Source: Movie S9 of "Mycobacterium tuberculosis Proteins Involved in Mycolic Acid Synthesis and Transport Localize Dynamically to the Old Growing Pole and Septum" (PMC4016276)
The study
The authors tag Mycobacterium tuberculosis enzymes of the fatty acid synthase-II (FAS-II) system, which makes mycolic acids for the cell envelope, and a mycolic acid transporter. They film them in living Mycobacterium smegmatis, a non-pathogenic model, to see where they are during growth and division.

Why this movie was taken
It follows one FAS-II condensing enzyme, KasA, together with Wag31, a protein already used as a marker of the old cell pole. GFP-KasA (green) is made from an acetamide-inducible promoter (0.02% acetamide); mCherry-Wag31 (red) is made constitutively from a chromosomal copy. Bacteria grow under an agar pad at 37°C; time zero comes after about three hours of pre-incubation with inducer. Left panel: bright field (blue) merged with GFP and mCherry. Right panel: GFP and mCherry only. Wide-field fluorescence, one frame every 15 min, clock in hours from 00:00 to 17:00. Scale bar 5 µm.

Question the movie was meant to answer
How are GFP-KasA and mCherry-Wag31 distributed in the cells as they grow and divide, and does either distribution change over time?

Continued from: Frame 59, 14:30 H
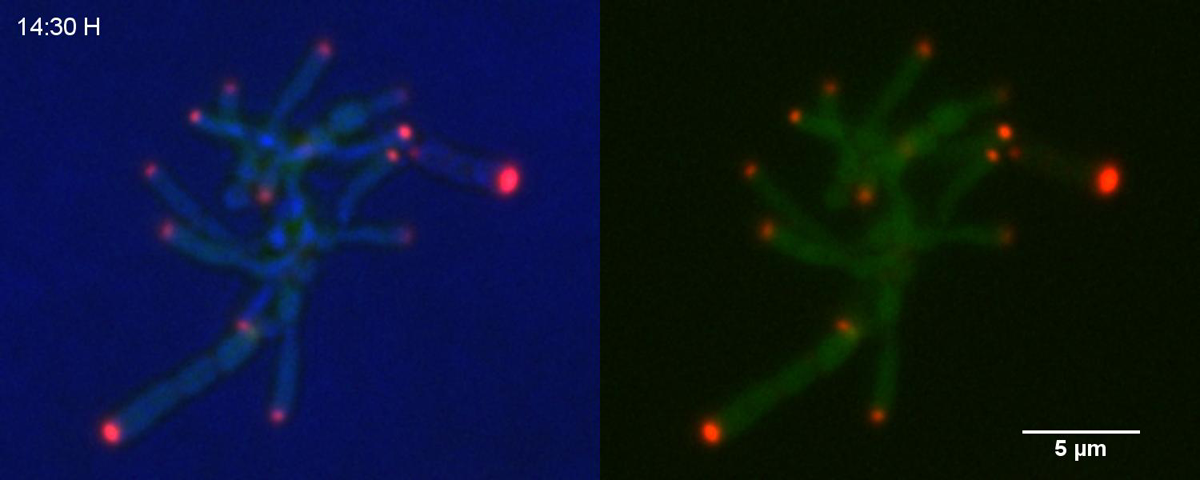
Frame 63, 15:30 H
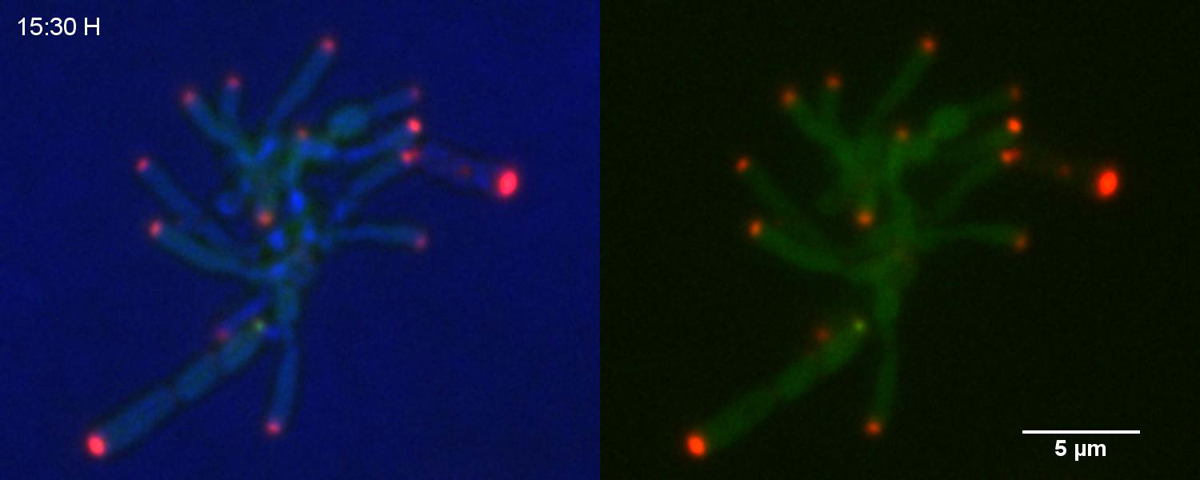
The GFP-KasA focus at the inner end of the sister's arm is strengthening and becoming clearly separate from Wag31. The other cell's Wag31-capped rod resumes growth and slides about 1 µm back along the arm, leaving its Wag31 roughly 1.6 µm from a compact, KasA-rich spot by 15:30. The spot brightens and sharpens through 15:00 and 15:15 as Wag31 moves away, so it cannot be bleed-through from the rod. KasA may be gathering at a new pole made by division, perhaps to supply mycolic acids, but an inclusion of induced fusion protein at the pole could look the same.

The scalloping persists, and faint Wag31 remains near the inner narrowing, supporting further division. The arm's old pole gains about 0.7 µm without a KasA focus; most branch tips gain 0.4-0.7 µm, the fastest nearly 1 µm. Another Wag31 spot sharpens beside the rounded compartment, possibly a new pole. GFP-KasA elsewhere stays diffuse, and the dead pole remains stationary.

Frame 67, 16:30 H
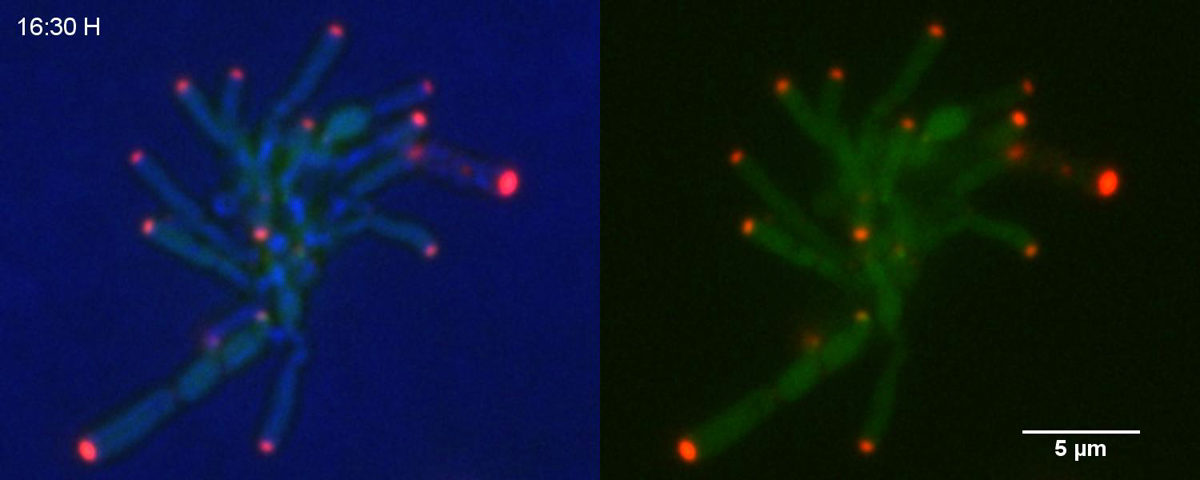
The KasA-rich inner end of the sister's arm gains Wag31 signal. Its focus stays compact while its mixture shifts from mostly GFP-KasA toward mCherry-Wag31, and it moves about 0.35 µm toward the cluster. The rod's Wag31 tip moves about 0.5 µm the other way, so bleed-through from that tip is less likely. The change could be a pole being assembled, or the rod's opposite end coming to overlap the focus, since the rod's body runs up to this point in bright field; an aggregate trapped at the pole remains possible. From 16:15 further compact GFP-KasA spots appear at the neck of the swelling rounded compartment and in the cluster's centre. Some hold almost no Wag31 signal, so they are KasA foci, though pools and aggregates are not distinguished.

The arm's narrowings deepen, with clearer KasA dips, supporting further division. A curved branch near the dead arm becomes sharply angled between 16:00 and 16:15, consistent with snapping at a septum, though crowding could buckle it.

The sister's old pole gains about 0.45 µm and the branch tips 0.3-0.9 µm, erasing its recent lead. KasA remains diffuse there.

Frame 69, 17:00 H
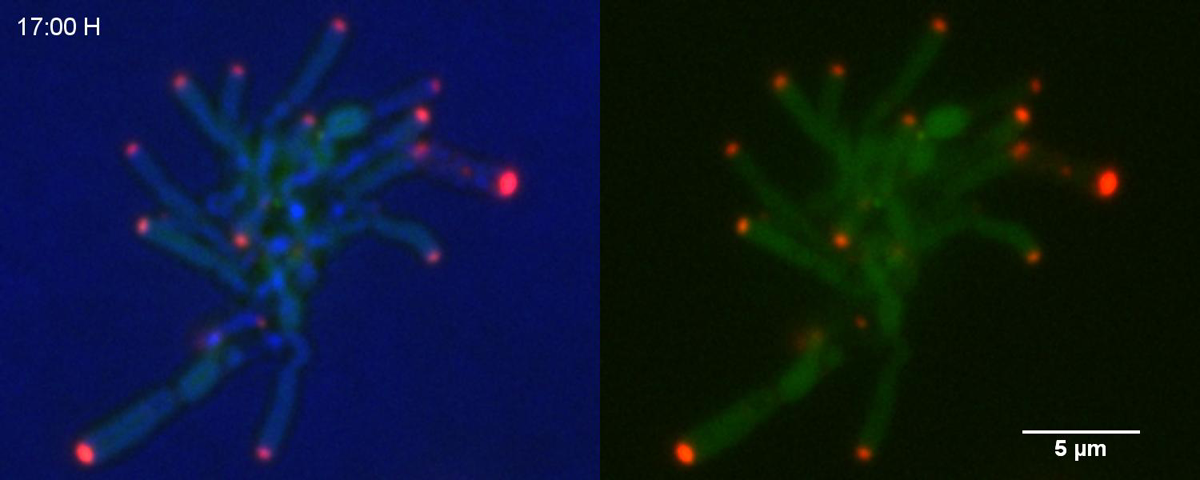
The inner compartment of the sister's old-pole arm has probably lysed or torn away. It keeps its shape and GFP-KasA through 16:45, but by 17:00 most of its signal and bright-field body are gone, leaving a small remnant. The adjoining compartment keeps its KasA, so a sealed septum probably protects it, as in the earlier dying arm.

The loss leaves the thin rod that ran alongside standing free, with Wag31 at both ends. One end lies where the mixed focus was, now mostly Wag31 with little KasA. The late Wag31 in that focus may therefore belong to this rod, overlapping KasA in the lost compartment. A blurred mixed spot about 1.9 µm away, next to the rod's other tip, could be the displaced KasA focus or a pool at that tip.

Compact KasA spots at the rounded compartment's neck and the cluster's centre persist, the second almost without Wag31 signal, so KasA does gather locally, whether as functional pools or aggregates. The tip inside the cluster moves about 0.9 µm, most others 0.2-0.4 µm, and the sister's old pole only about 0.2 µm. Wag31 remains polar while most KasA stays diffuse.

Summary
*M. smegmatis* grows by inserting envelope near Wag31-marked poles. One polarised rod, with a large Wag31 focus at one pole and a small one at the other, elongates from about 6.5 to 10 µm by 02:30. Two faint Wag31 spots flank its mid-cell pinch from 00:45 and become two offset new poles by 04:45. Wag31 at the next suspected division sites then moves outward at the tips of thin side outgrowths, clear by 07:00. Several of these behave like new poles growing past attached neighbours; one new pole slides out of focus and re-emerges along the sister's arm by 10:45. The result by 17:00 is a branched, partly compartmented microcolony with many Wag31-capped tips.

The arm with the largest Wag31 focus widens and is pinched into compartments by 12:00. Its outer compartment loses GFP-KasA from 13:00 to 14:00, and the middle one disappears by 13:45. Its pole stops advancing while other tips grow. The sister arm's inner compartment is mostly gone by 17:00. GFP-KasA, the FAS-II condensing enzyme, is mainly diffuse in cells that keep their cytoplasm, with a few compact foci from 13:15.

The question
The movie answers this clearly for Wag31 and partly for KasA. Wag31 stays concentrated at poles, with more at the two original poles. It appears at division sites, then at new poles and outgrowth tips (00:45, 07:00, 12:00, 17:00); the pattern persists while sites multiply. GFP-KasA fills the cytoplasm and thins at constrictions. Its level in the sister's arm roughly doubles by 07:00 and then changes little, though focus and thickness affect this.

KasA does change late: a focus appears at the inner, probably new, pole of the sister's arm at 13:15 and strengthens to 15:30, and others appear in the cluster from 16:15. Their GFP far exceeds what their Wag31 signal could leak, and GFP-KasA without mCherry-Wag31 forms polar and internal foci in the companion Movie S4. Functional pools and aggregates are not distinguished. Enrichment at ordinary Wag31 tips remains undecided. Soluble GFP in the control Movie S6 falls to about half its cytoplasmic level at Wag31 spots, whereas GFP-KasA stays about level. However, the dead cap still gives substantial green signal, and subtracting that as bleed-through brings KasA back to about the control level; if some of it is retained KasA, this over-corrects.

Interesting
1. Wag31 at suspected division sites precedes side outgrowths (04:00-07:00). Similar outgrowths at kinks appear in the mCherry-Wag31 plus free GFP control, so GFP-KasA is probably not required. Stalled separation can cause lateral buds in other work (PMC5430687), and extra Wag31 may too. The association is firm, the cause uncertain. Compare unlabelled cells, and mCherry-Wag31 as the only Wag31 copy, with a septum stain.

2. The arm with most Wag31 widens, then loses compartments one at a time (13:00-14:00); another compartment is lost from the sister arm at 17:00. No such loss is evident in the free-GFP control through 14:00, but one lineage each cannot assign a cause. Sealed septa probably protect neighbours. Death of the outer compartment is likely; lysis of the others is less certain. Add propidium iodide and a membrane dye, and repeat without inducer.

3. Small Wag31 clusters often support growth comparable to large ones, and the dead pole keeps its bright cap. Wag31 amount may therefore not set growth rate. I am moderately confident, as bending, drift and overlap blur measurements. Pulse-label new envelope with fluorescent D-amino acids or trehalose probes and compare incorporation with Wag31 intensity at each tip.

